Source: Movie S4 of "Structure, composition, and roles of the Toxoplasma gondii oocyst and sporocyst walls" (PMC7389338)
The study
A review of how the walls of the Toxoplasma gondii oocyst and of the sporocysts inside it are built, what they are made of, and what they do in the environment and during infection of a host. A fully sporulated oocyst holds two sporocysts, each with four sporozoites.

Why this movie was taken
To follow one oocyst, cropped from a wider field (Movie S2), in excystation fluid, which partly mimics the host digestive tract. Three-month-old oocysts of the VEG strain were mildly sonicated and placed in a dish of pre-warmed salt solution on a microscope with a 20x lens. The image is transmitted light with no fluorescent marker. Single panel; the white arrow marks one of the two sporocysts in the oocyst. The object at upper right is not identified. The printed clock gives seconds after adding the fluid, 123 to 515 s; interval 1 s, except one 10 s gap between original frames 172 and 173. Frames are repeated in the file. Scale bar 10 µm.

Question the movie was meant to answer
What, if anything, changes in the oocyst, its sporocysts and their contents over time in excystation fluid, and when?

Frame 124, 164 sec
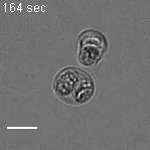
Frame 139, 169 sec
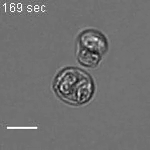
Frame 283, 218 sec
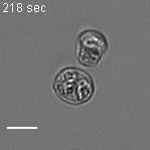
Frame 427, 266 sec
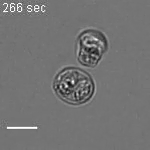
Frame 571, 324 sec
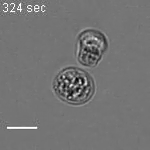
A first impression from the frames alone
One sporocyst becomes agitated about 70 s before opening, then releases elongated bodies within about one second. From about 208 s the arrowed sporocyst's contents keep changing form (closed oval at 210 s, hook at 218 s, scattered granules at 221 s, bars and streaks to 265 s), while its partner mostly holds its pattern except at 232-240 s. The notes put the opening at 280 s, between one recorded second and the next. By 287 s long smooth curved bodies lie across the former boundary. Long agitation followed by sudden release suggests a wall that weakens and then fails at a threshold. Inference: parasite pushing may time the failure, or the sutures may fail by themselves and the agitation may only be a parallel response. Because both sporocysts share one oocyst, the difference must come from local fluid access, suture state or parasite readiness.

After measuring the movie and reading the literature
Parasites stir, then their inner capsule opens
Inside one Toxoplasma oocyst the parasites in one of its two capsules moved persistently for about 70 seconds before that capsule opened within a second; the authors already describe this, and the wait differed among the few other capsules that could be timed.

What could not be tested comes first. No movie blocks parasite movement, omits the fluid, marks fluid entry or resolves the sutures, so cause and wall mechanism remain inference. The test that could be run, whether sustained movement precedes opening in other sporocysts, gave a mixed answer: clear in 4 of 8 timed sporocysts, threshold-dependent in the other 4.

The observation itself holds for the arrowed sporocyst. Its second-to-second pattern change sits at about 0.09 before 208 s and rises roughly fourfold at 208-218 s, while its partner stays near 0.10 except for a burst at 231-242 s and the oocyst wall stays near 0.02. The onset is stable across nine settings at 208-209 s, and 208 or 214 s in the parent field. At 279 s the contents are confined; at 280 s long curved bodies are out. The breach takes at most one recorded second, and the contents rearrange for about five. Short bursts near 129 and 142 s and a lull at 255-266 s mean this is sustained but uneven movement, not a first stirring or a steady rise.

Elsewhere in the same dish, oocyst 6 moves from 266 s and opens at about 351 s or later, oocyst 32 moves from 406 s and opens near 418 s, and the free sporocyst moves strongly from about 464 s and bursts between 481 and 482 s. Oocysts 14, 19, 27 and 65 also opened, but their leads depend on the threshold; in 27 and 65 the lead can vanish, and 27 was barely above baseline in its last ten seconds. Some sporocysts moved without a clear opening (52B), and in oocyst 14 the early mover was not the one seen to open. Opening times in the field were judged by eye. All come from one experiment.

A wall that weakens and then gives way fits, and agrees with the electron micrographs in Fig. 7. It is equally possible that the sutures part by themselves while the parasites happen to be active. The variable leads argue against time spent pushing as the only timer. The first reader's claim that the difference between partners must come from three named causes is too strong; chance timing also fits.

The source paper already reports this. Its Movie S4 caption describes increasing movement in one of two sporocysts before excystation at about 280 s, and its text gives the same mechanism. Only the measured timing and its spread are added. Searches found no closer open paper; the older primary work was not opened.

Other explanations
1) Sutures part by themselves and movement is a parallel response. For: variable leads; oocyst 27 with little rise before opening; 14A shows bursts to about 250 s while its partner 14B is the one seen to open near 465 s; 52B moves without clear opening. Against: no timed sporocyst was wholly still. Not excluded, about 45%. 2) A small leak first, movement as its result. Against: contents stay confined for 71 s. Not testable without a dye; about 20%. 3) Whole-sporocyst rolling or passive shaking: the pattern changes form rather than only turning, but out-of-plane turning is not fully excluded; about 10%. 4) Focus, drift or compression: wall, partner and neighbour do not change with it, field drift at most 0.5 px; under 2%. Rivals overlap and need not sum to one.

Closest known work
Nearest: PMC7389338 (source, opened): same event, movie and mechanism; left as new only the 208 s onset, the 71 s lead, the partner comparison in numbers and the spread in one field. PMC5027544 (opened, passages): same group and oocyst type, plates and sutures, bile-excysted sporozoites; no such timing in passages read. PMC7248298 (opened, passages): release in macrophages; no such timing in passages read. PMC8496345 (opened, passages): wall and sutures under bleach; no live opening in passages read. Christie 1978, Ferguson 1979, McKenna & Charleston 1982: not opened, known only as cited by the source.

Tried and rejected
Focus and drift (rejected). Whole-oocyst activity over 59 objects mixes both sporocysts and includes rolling or drifting objects (28, 45a), so half-oocyst regions were used. Nine onset settings: leads stable for M (66-72 s), 6 (85 s), 32 (12 s); unstable for 27 (0-28 s), 65 (-17 to 11 s), 14 (125-228 s), 19 (9-68 s). My first report gave about 5 s as the shortest lead from oocyst 14 by eye; the rule contradicts it (weak early activity), so that bound is withdrawn. In S3 the roll-corrected signal was 0.10-0.26 long before 464 s with isolated spikes, so weak earlier movement there cannot be excluded. 34b, 37, 8b, 54 and free sporocyst 57 changed across the unrecorded 294-304 s gap and were not timed. 25, 46 and 60 gave no opening time I could fix. S1 is needle damage, not a control for this fluid.

